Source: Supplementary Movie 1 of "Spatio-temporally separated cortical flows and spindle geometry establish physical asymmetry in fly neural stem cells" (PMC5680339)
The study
The authors film asymmetrically dividing neuroblasts (neural stem cells) of third-instar Drosophila larvae, using live imaging, photoconversion, photobleaching and laser cutting, and ask how the distribution of non-muscle Myosin II is controlled during division.

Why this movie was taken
It is a photoconversion experiment in a wild-type neuroblast within an intact larval brain lobe. Myosin's regulatory light chain (Spaghetti squash, Sqh) is fused to mDendra2, a fluorescent protein that changes colour when irradiated at 405 nm. Myosin was converted on the apical cortex only, shortly before or around anaphase onset. Single panel, white on black; white is Sqh::mDendra2, apparently the converted form only (the legend does not specify the channel). The first frame is the first after conversion. Frames are 30 s apart, for about 12.5 min; clock h:mm:ss.ms. Scale bar 5 µm. The apical side is not labelled, and the separate bright spots are not identified.

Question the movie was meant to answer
Where is the Myosin that was converted at the apical cortex found over time as the cell divides?

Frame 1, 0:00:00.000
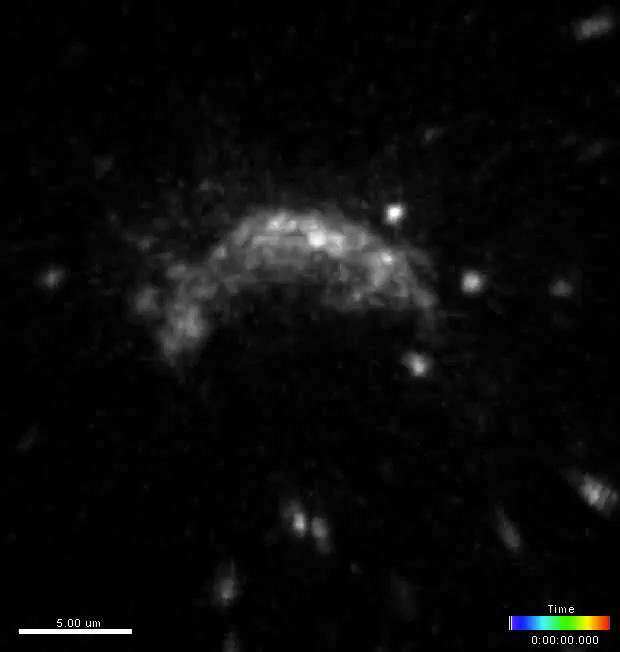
The cell is a neuroblast, a large neural stem cell in the larval brain, poised to divide into a big self-renewing neuroblast at its apical side and a small ganglion mother cell at its basal side. Non-muscle Myosin II, followed here through its regulatory light chain Sqh, pulls on cortical actin to generate tension and, later, to constrict the cleavage furrow. From other work, Myosin surrounds the neuroblast cortex at metaphase, then leaves the apical cortex early in anaphase and the basal cortex only later. The apical side is thus freed to expand first, and the furrow forms closer to the basal pole. Photoconversion marks only the apical pool, so it can test whether those molecules travel along the cortex toward the furrow or detach into the cytoplasm.

At this moment the converted Myosin still sits where it was marked: it forms a cap about 12 µm across, which defines the apical side, with a patchy texture that probably reflects clusters of actomyosin. The cell interior and the expected basal cortex carry almost no signal, but unconverted Myosin there would be invisible. No furrow indentation is evident, consistent with a cell near anaphase onset. The bright spots outside the cap cannot be assigned to this pool.

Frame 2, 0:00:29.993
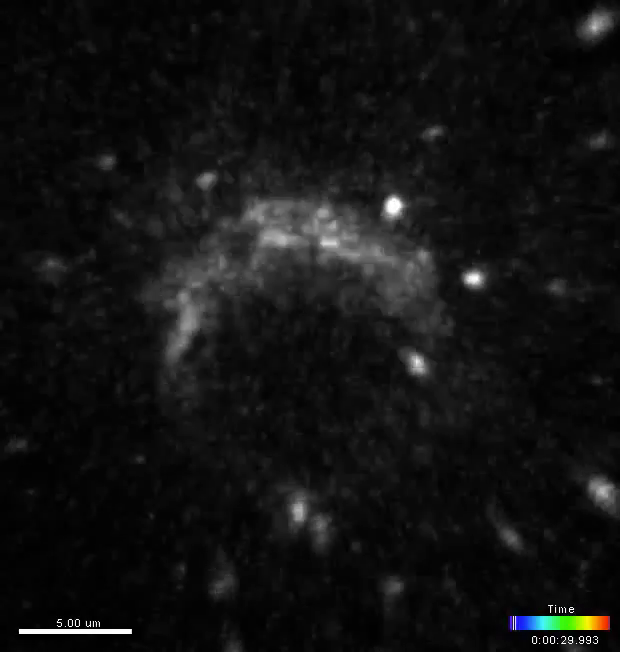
The apical Myosin cap is beginning to thin and disperse, as expected if the apical cortex is starting to release its Myosin at anaphase onset. Converted Sqh has dimmed modestly across the cap and lost several of its bright clusters, while nearby bright spots have if anything brightened, so bleaching is an unlikely cause. At the same time, the cap's flanks reach farther toward the basal side: on one flank the Myosin now forms a narrow streak along the lateral cortex with a faint tail 1 to 2 µm beyond the old edge, and the other flank has extended less.

A faint rim, brighter than both the cell interior and the tissue outside, now also outlines the rest of the neuroblast, including basal cortex about 6 µm beyond the cap's edge. The whole image is slightly brighter, which could help reveal such a rim, but none was detectable 30 s earlier. Cortical flow away from the apical pole fits the streak. Reaching the basal cortex so soon is easier to explain if some molecules detached, crossed the cytoplasm and rebound. No furrow is visible, so redistribution has begun before detectable ingression.

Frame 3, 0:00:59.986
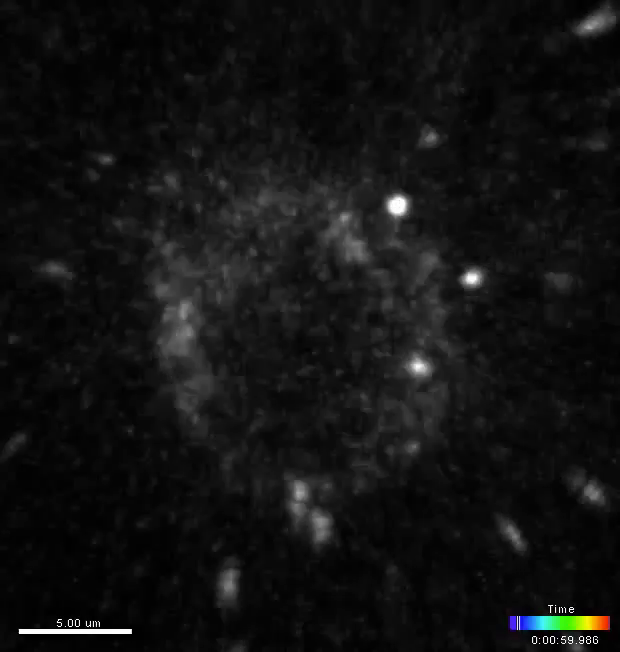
The neuroblast is now rapidly clearing Myosin from its apical cortex, as expected in early anaphase, and the released molecules have spread around the whole cell. The continuous cap has broken down to a faint haze with one surviving patch to one side of the pole, while neighbouring bright spots hold their intensity, so bleaching alone still cannot explain the loss.

Converted Sqh now forms a dim ring around the entire cell outline. It persists best along the sides, as a patchy band on the stronger flank that reaches about 1 to 2 µm farther basally, and the rim over much of the basal cortex has brightened to about twice the level of the interior. Apical depletion with basalward spread fits cortical flow along the sides. The gain at basal cortex that was never converted suggests that detachment, spread through the cytoplasm and rebinding also contribute.

The rim has not brightened enough to account for what the apex lost, so some Myosin is probably still dispersed in the cytoplasm or spread too thinly to detect. No clear furrow or concentrated equatorial band is visible yet.

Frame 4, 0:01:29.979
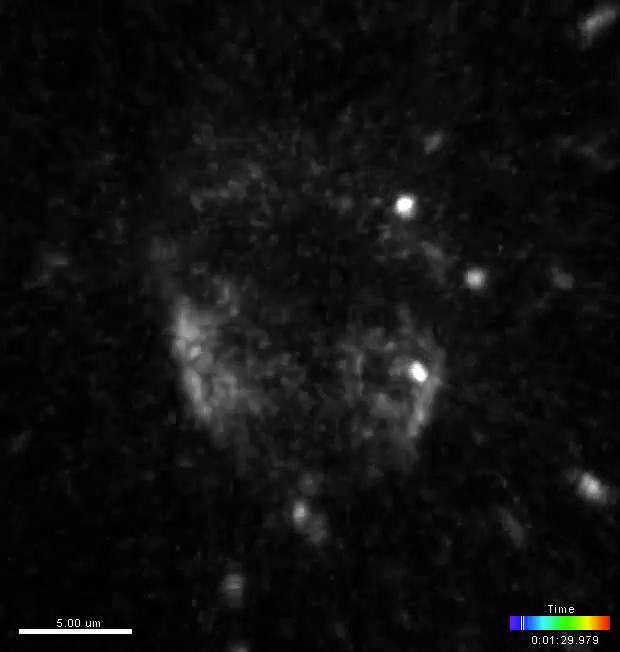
The neuroblast is now gathering its formerly apical Myosin into a broad lateral belt where the cleavage furrow would be expected to form, while its apical side begins to expand. The last apical patch has gone, leaving dim speckle along the apical cortex, and this dim outline now bulges about 1 to 3 µm beyond the cap's original outer edge while spots beside the cell barely shift. In other neuroblasts, apical loss of Myosin is likewise followed by biased apical expansion (PMC10331462).

Converted Sqh has brightened on both flanks, and the weaker flank has changed most, from a dim trace to a distinct cortical streak. Because only apical Myosin was marked, this gain cannot come from newly recruited, unconverted molecules. The belt's apical edge has retreated basally while its basal edge has changed less, so the Myosin is being compacted as well as moved. That fits cortical flow, although selective rebinding at the equator of molecules dispersed around the cell could also contribute.

Faint signal spans the basal half between the flanks while the apical half stays dark. Freely diffusing Myosin should spread more evenly, so this is probably cortex above or below the midplane. The flanks converge basally, but no clear furrow notch is visible yet.

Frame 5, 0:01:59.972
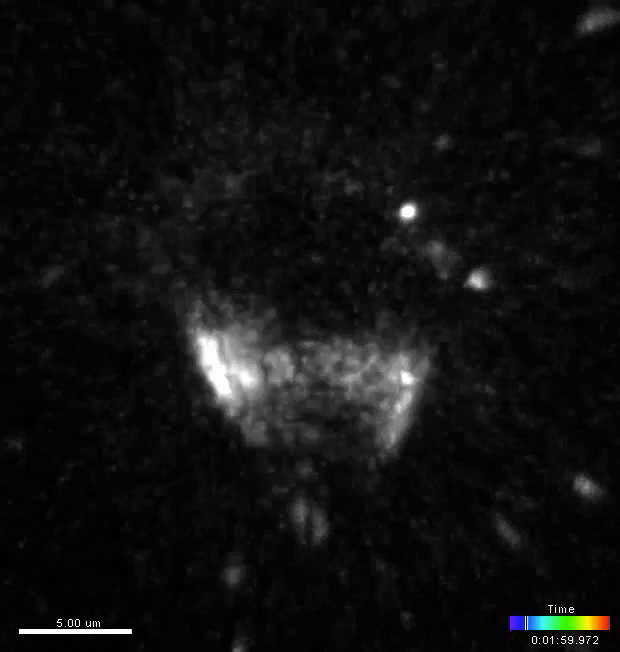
The neuroblast is concentrating its formerly apical Myosin into a belt around the future cleavage site, and that belt has probably begun to constrict. Converted Sqh has brightened strongly along one flank and more modestly on the other, while the steadier bright spots nearby have not brightened. A mottled band with a sharp apical border now joins the flanks, supporting the earlier reading of cortex wrapping around the cell.

The belt's apical edge has moved another 1 µm or so basally while its basal edge has barely changed, so Myosin continues to compact from the apical side, as expected for cortical flow. The belt seems to gain more signal than the remaining apical haze could supply, so Myosin that had detached or spread too thinly to see may also be rejoining the cortex there.

Both flanks have moved inward, narrowing the cell by 1 to 2 µm at this level. This is probably early ingression, although no notch is visible and the unmarked basal cortex could hide one.

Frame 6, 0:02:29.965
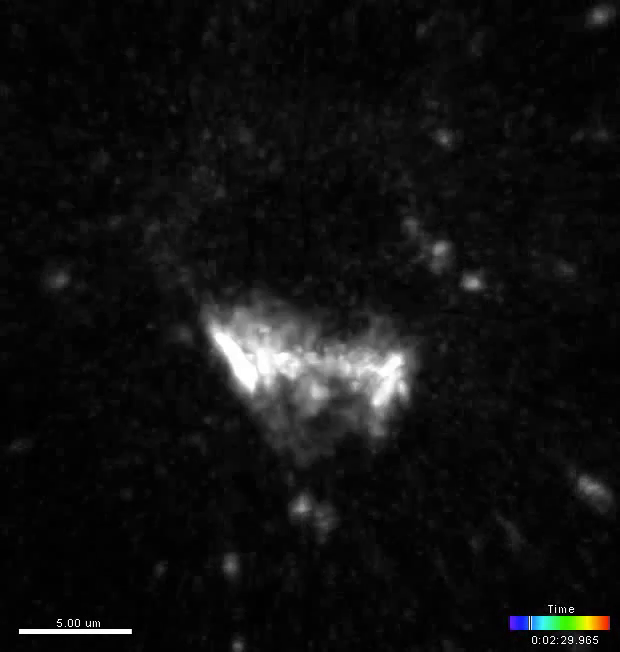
The neuroblast is now loading its Myosin belt more densely as the furrow ingresses. Converted Sqh in the belt has nearly doubled in brightness since the last frame, and its brightest part forms an uneven line joining two intense streaks on the flanks. The belt as a whole is still about 2.5 to 3 µm deep, so it has become denser more than narrower. Nearby spots have not brightened in step, so this reflects real accumulation. Both flanks have moved inward, narrowing the cell by a further 1.5 µm or so, and their streaks slant more steeply toward the division axis. This strengthens the earlier reading of ingression, although the basal side of the furrow is still poorly outlined.

The belt's apical edge has stopped retreating, and haze there has brightened slightly. On the weaker flank, the basal end of the bright streak has instead shifted apically by 1 to 2 µm. Myosin may therefore now be converging from both sides, perhaps as basal cortical flow begins, though constriction could also draw the cortex together. Rebinding from the cytoplasm may add to the gain.

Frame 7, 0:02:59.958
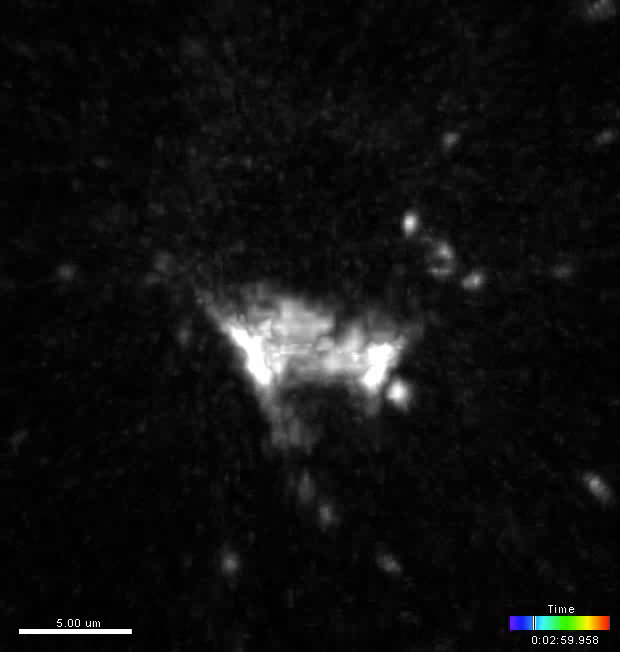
The neuroblast's Myosin ring keeps constricting, and the whole belt has shifted apically as the basal cortex just beyond it clears. The two flank accumulations of converted Sqh have moved about 1 to 1.5 µm closer together and become shorter and thicker. Fainter arms flare apically from them, probably along the shoulders of the future neuroblast as the furrow draws inward.

Basal to the ring, the haze that joined the flanks has largely gone, leaving a dim tail on one side, and the ring's basal border is now sharp. Myosin that had spread basally is therefore probably being drawn back by a basal-to-apical flow, which strengthens the case for convergence from both sides. Local detachment could also clear it.

The band between the flanks has moved about 1 µm apically at both of its edges while keeping a similar overall depth, with more of its signal now on the apical side. Tilting of the ring, flow from the basal side or some apical return could explain this. The spot now separate from one flank can be followed back to a spot present at the cap's margin from the start, so it is not a piece shed by the ring.

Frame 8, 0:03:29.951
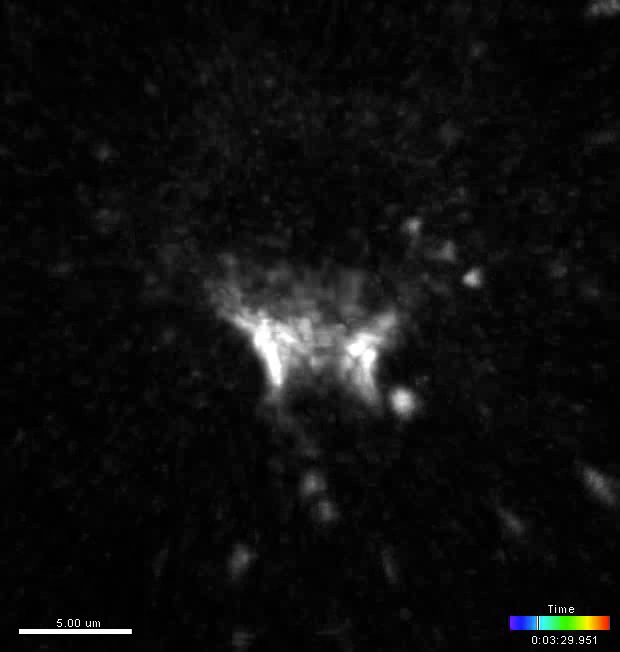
The neuroblast's furrow keeps ingressing at about the same rate, and it now begins to show both of its sides. The two accumulations of converted Sqh have closed by roughly another 1 µm, to about 4 µm apart. On one flank the streak now bends outward basal to its narrowest point, giving the first hint of the future ganglion mother cell's shoulder; the other flank still slants inward.

Myosin is also redistributing around the ring. The patchy band between the flanks has dimmed, while the apical arm on one flank has brightened and faint haze reaches about 1 µm farther apically. Some Myosin may therefore be leaving the ring toward the neuroblast cortex, as reported for Myosin efflux in other work, although cortex bending into the furrow could also create these arms. Several nearby spots dimmed too, so focus or bleaching may explain part of the band's loss.

The basal tail has faded further, consistent with continued clearing by flow or detachment.

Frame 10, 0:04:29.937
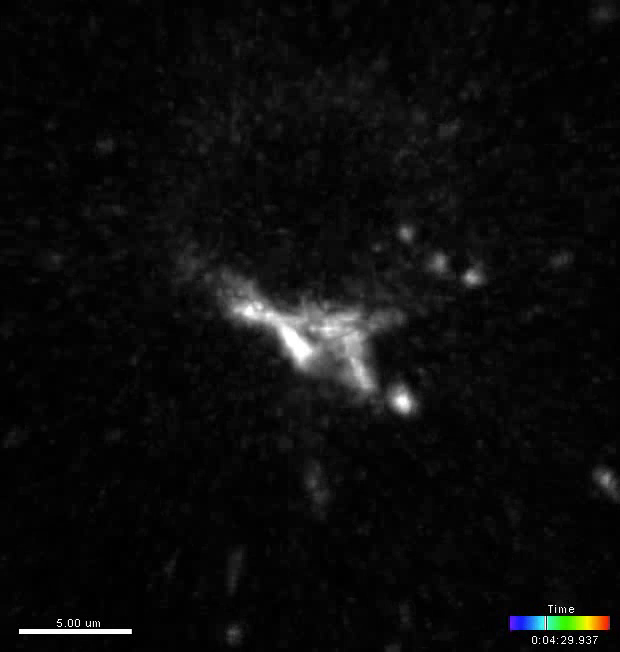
The neuroblast's furrow is still closing, but now unevenly. Over the last minute the more strongly labelled flank has moved inward by more than 1 µm while the other has moved about half as far, leaving roughly 2.4 µm between them. The slower flank has also dimmed, and both streaks lean the same way, so the ring is probably closing off-centre or tilting. One-sided ingression is common in other dividing cells.

Converted Myosin is also spreading along the neuroblast side of the furrow. On the leading flank, the arm has brightened and reaches about 1 to 1.5 µm farther out along the cell's shoulder. This fits the outflow of Myosin from the ring reported in neuroblasts at mid-closure (PMC10238489), although cortex folding into the furrow could contribute; the opposite arm remains faint. The haze between the flanks has instead withdrawn basally by about 1 µm into a flatter band, which could be the ring's near or far arc or the neuroblast's new basal face.

Farther apically, a dim cortical outline shows the neuroblast's expanded dome. The future ganglion mother cell's cortex shows almost no converted Myosin, and the tail along its side has gone.

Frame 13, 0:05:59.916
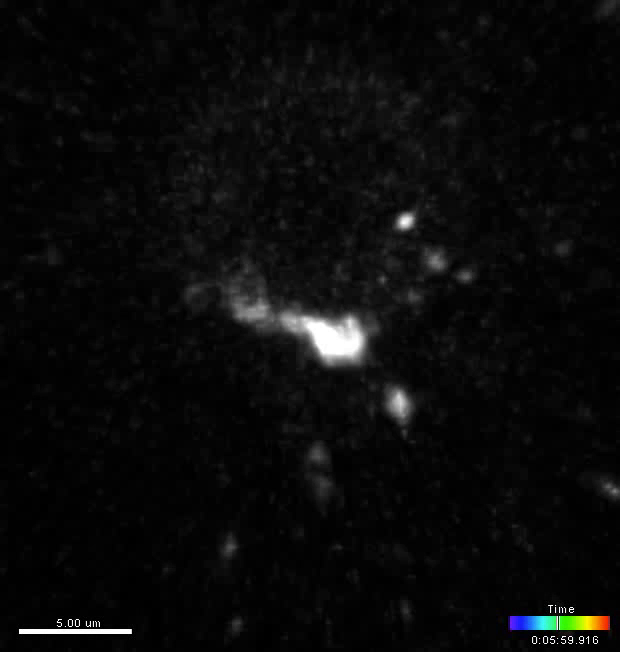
The neuroblast's contractile ring has now closed to a compact knot, so furrow ingression is nearly complete. The two accumulations of converted Sqh kept approaching and have merged into one intense mass about 2.5 µm wide. The leading flank covered most of the remaining distance, which supports off-centre closure, while the lagging streak shortened and moved apically. A small opening could still be hidden within the saturated signal, so this does not show that the daughters have separated.

The flat band between the flanks shrank along with the ring; it was therefore more likely the ring's own near or far arc than the neuroblast's new basal face.

The arm along the neuroblast's shoulder persists but has dimmed and thinned near the knot, and the opposite arm has almost vanished. Sustained, strong efflux is thus not evident, though Myosin could be dispersing too thinly to see. The ganglion mother cell's cortex still shows no clear converted Myosin.

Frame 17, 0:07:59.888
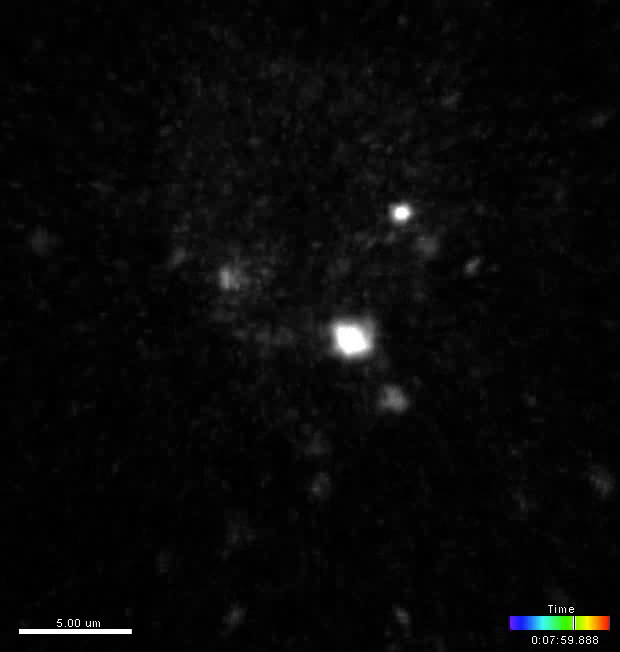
The neuroblast's contractile ring is finishing the visible part of its closure, leaving converted Myosin in a compact, midbody-like remnant between the daughters. During the first minute, the notch on the apical side of the knot filled in. The mass then rounded up, shrinking from about 2.4 to 1.6 µm across, and it was still becoming slightly smaller in the last 30 s. A slowing, rounding mass fits a ring reaching its minimum size, but Myosin alone cannot show whether a cytoplasmic bridge remains or abscission has occurred.

The arm linking the ring to the neuroblast's shoulder has broken up. Its portion nearest the knot thinned and vanished, while a dim patch persists farther out and has shifted about 1 µm apically. Outward cortical flow could do this, as could local detachment with the shoulder rounding up. One nearby spot stays bright while others dim, so bleaching may contribute.

A dim outline still marks the neuroblast's expanded apical dome, two to three times brighter than the tissue outside, but no bright converted cap has re-formed there. The ganglion mother cell's cortex shows no clear gain.

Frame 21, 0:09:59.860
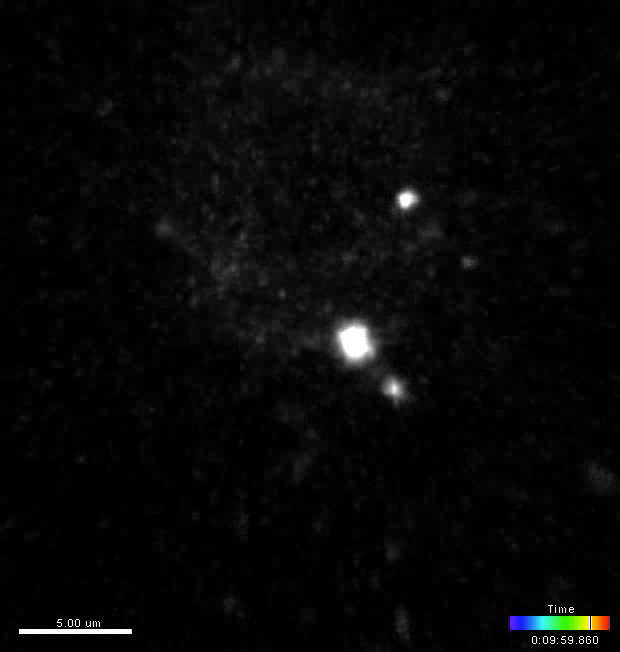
The neuroblast has entered a quiet phase after furrow closure: most of the detectable converted Myosin stays locked in the midbody-like remnant, which holds at about 1.6 to 1.7 µm across with almost no movement. Its saturated signal could hide slow loss or exchange, and an open bridge cannot be ruled out.

The small pool left on the neuroblast's shoulder keeps dispersing. Its patch stretched outward over the first minute into a streak about 3 µm long, then broke into fainter speckle while keeping nearly all its summed signal, and faded gradually after that. Spreading along the shoulder therefore explains the break-up better than sudden detachment, with slow release or bleaching adding to the fade.

The neuroblast's dome remains faintly outlined and filled, more than twice as bright as the tissue around it, so a thin pool of converted Myosin probably remains on its cortex or in its cytoplasm without forming a cap.

The spot basal to the remnant became more compact and brighter and now lies about 0.6 µm closer to it. It was present before the ring formed, so it is more likely a neighbouring or membrane-attached structure than a ring fragment; the ganglion mother cell's cortex otherwise shows no clear gain.

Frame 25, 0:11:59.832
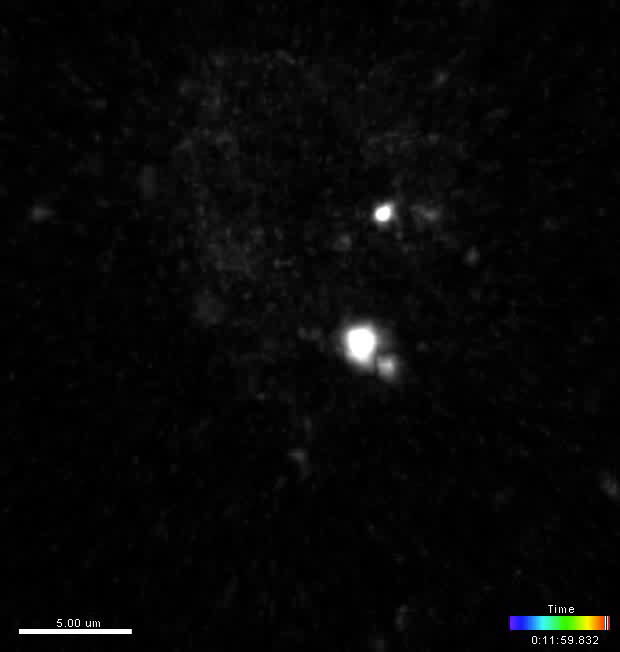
The neuroblast still holds most of its detectable converted Myosin in the midbody-like remnant, about six minutes after the ring closed to a knot. In other work, Myosin labels the neuroblast midbody stably, even through later divisions (PMC4544045). The remnant briefly stretched toward the spot on its basal side, then rounded up again, with no lasting change in size.

The clearest change is in that basal spot. It held its distance for the first 30 s, then drew steadily toward the remnant, from about 2.8 to 1.5 µm between centres, until their edges nearly touched. Because the spot was there before the ring formed, it is probably not a ring fragment. Continued approach could mean a membrane or cortical link being reeled in, or a neighbouring structure brought closer as the cells settle.

On the neuroblast's shoulder, the faint speckle flickered and ended dimmer, so it shows no directed flow. Neither the apical cortex nor the ganglion mother cell's cortex shows a clear gain. Myosin converted apically has thus largely ended up at the division site, with a thin, dim pool still outlining the neuroblast.

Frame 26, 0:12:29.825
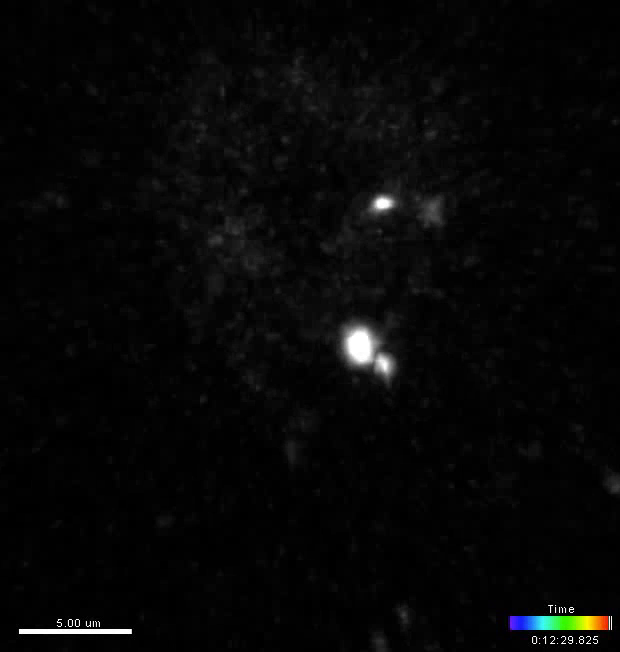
The division site has barely changed: the compact, midbody-like remnant still holds most of the detectable converted Myosin and is slightly elongated, within its usual fluctuation. The basal spot remains pressed against it, about 1.3 to 1.4 µm away between centres, so its earlier approach has slowed or stopped as the two came into contact. The spot is a little brighter and has a short basal tail, but one frame cannot show whether it is gaining Myosin or fusing. An unassigned bright spot farther apically shifted about 0.4 µm away from the remnant, so the structures here are not simply drifting together.

The faint speckle over the neuroblast only flickers, with no cap re-forming apically and no clear gain on the ganglion mother cell's cortex. Over the movie, apically converted Myosin left the apical cortex, spread thinly around the cell, gathered in the furrow and largely stayed there, while the apical side expanded several micrometres. Compaction along the sides favours cortical flow in the gathering step; the early appearance of marked Myosin at the basal cortex suggests that detachment and rebinding contributed. Whether abscission has occurred remains unknown.

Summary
The neuroblast divides by releasing Myosin from its cortex and concentrating it in a ring that pinches off a small basal daughter. At 0:00 converted Myosin forms an apical cap. By 1:00 the cap has mostly broken down and a dim ring of converted Myosin surrounds the whole cell, including basal cortex. By 1:30 most of it is gathering in a lateral belt while the apex is nearly dark. The belt compacts from its apical side, brightens and tightens between 2:00 and 3:00, and then shifts about 1 µm apically as its basal border sharpens, suggesting convergence from both sides. Meanwhile the dim apical outline moves outward by roughly 4 to 6 µm, mostly between 1:00 and 3:30, so the apical side expands as its Myosin leaves. In other neuroblasts too, apical clearing precedes biased expansion (PMC10331462). By 3:30 the two flanks are about 4 µm apart, with arms along the neuroblast's shoulders that may reflect Myosin efflux (PMC10238489) or cortex folding into the furrow. One flank then leads, and the ring is a compact knot by about 6:00. The knot rounds into a midbody-like remnant about 1.6 to 1.7 µm across by 8:00 and persists to 12:30, while the shoulder signal slowly disperses.

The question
The movie answers where the converted Myosin goes clearly, but how it travels only partly. It leaves the apical cortex (0:00 to 1:30), passes through a dim stage spread around the cell (0:30 to 1:00), gathers at the lateral cortex and furrow (1:30 to 3:30), and mostly remains in the compact remnant (8:00 to 12:30). A smaller pool lies along the neuroblast's shoulder before fading, and the dome stays faintly outlined. No apical cap re-forms, and the ganglion mother cell's cortex shows no clear gain. The retreating apical edge favours cortical flow, and in the study's companion movie laterally converted Myosin stays together as it moves into the furrow. The early basal signal suggests that some molecules also detach and rebind. Saturation prevents a reliable count. This is one cell, with the apical side inferred from the cap.

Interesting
1. The ring closed off-centre: the knot sits roughly 2 µm from the midline of the 1:30 belt, toward the initially weaker flank. Uneven Myosin loading or neighbour contact could bias closure. Moderately sure, though tilt or drift could contribute. Test: end-on imaging with a membrane marker, comparing cells and converting one flank.

2. Converted Myosin stayed in the remnant for over six minutes after closure, suggesting slow exchange, perhaps stabilising the bridge. Other work reports that Myosin marks neuroblast midbodies through later divisions (PMC4544045). Retention is fairly certain; slow turnover is less so, because of saturation. Test: unsaturated imaging, photobleaching the remnant, and septin or Anillin and membrane markers to stage abscission.

3. Marked Myosin reached basal cortex about 6 µm beyond the cap within 30 to 60 s, before the belt formed. Apically converted Myosin heavy chain in the study's isolated neuroblast also spread over the cell before gathering. Release and rebinding may therefore work alongside flow. Moderately sure, because the signal is dim. Test: faster imaging after conversion, and conversion of a cytoplasmic patch to ask whether it loads the furrow.

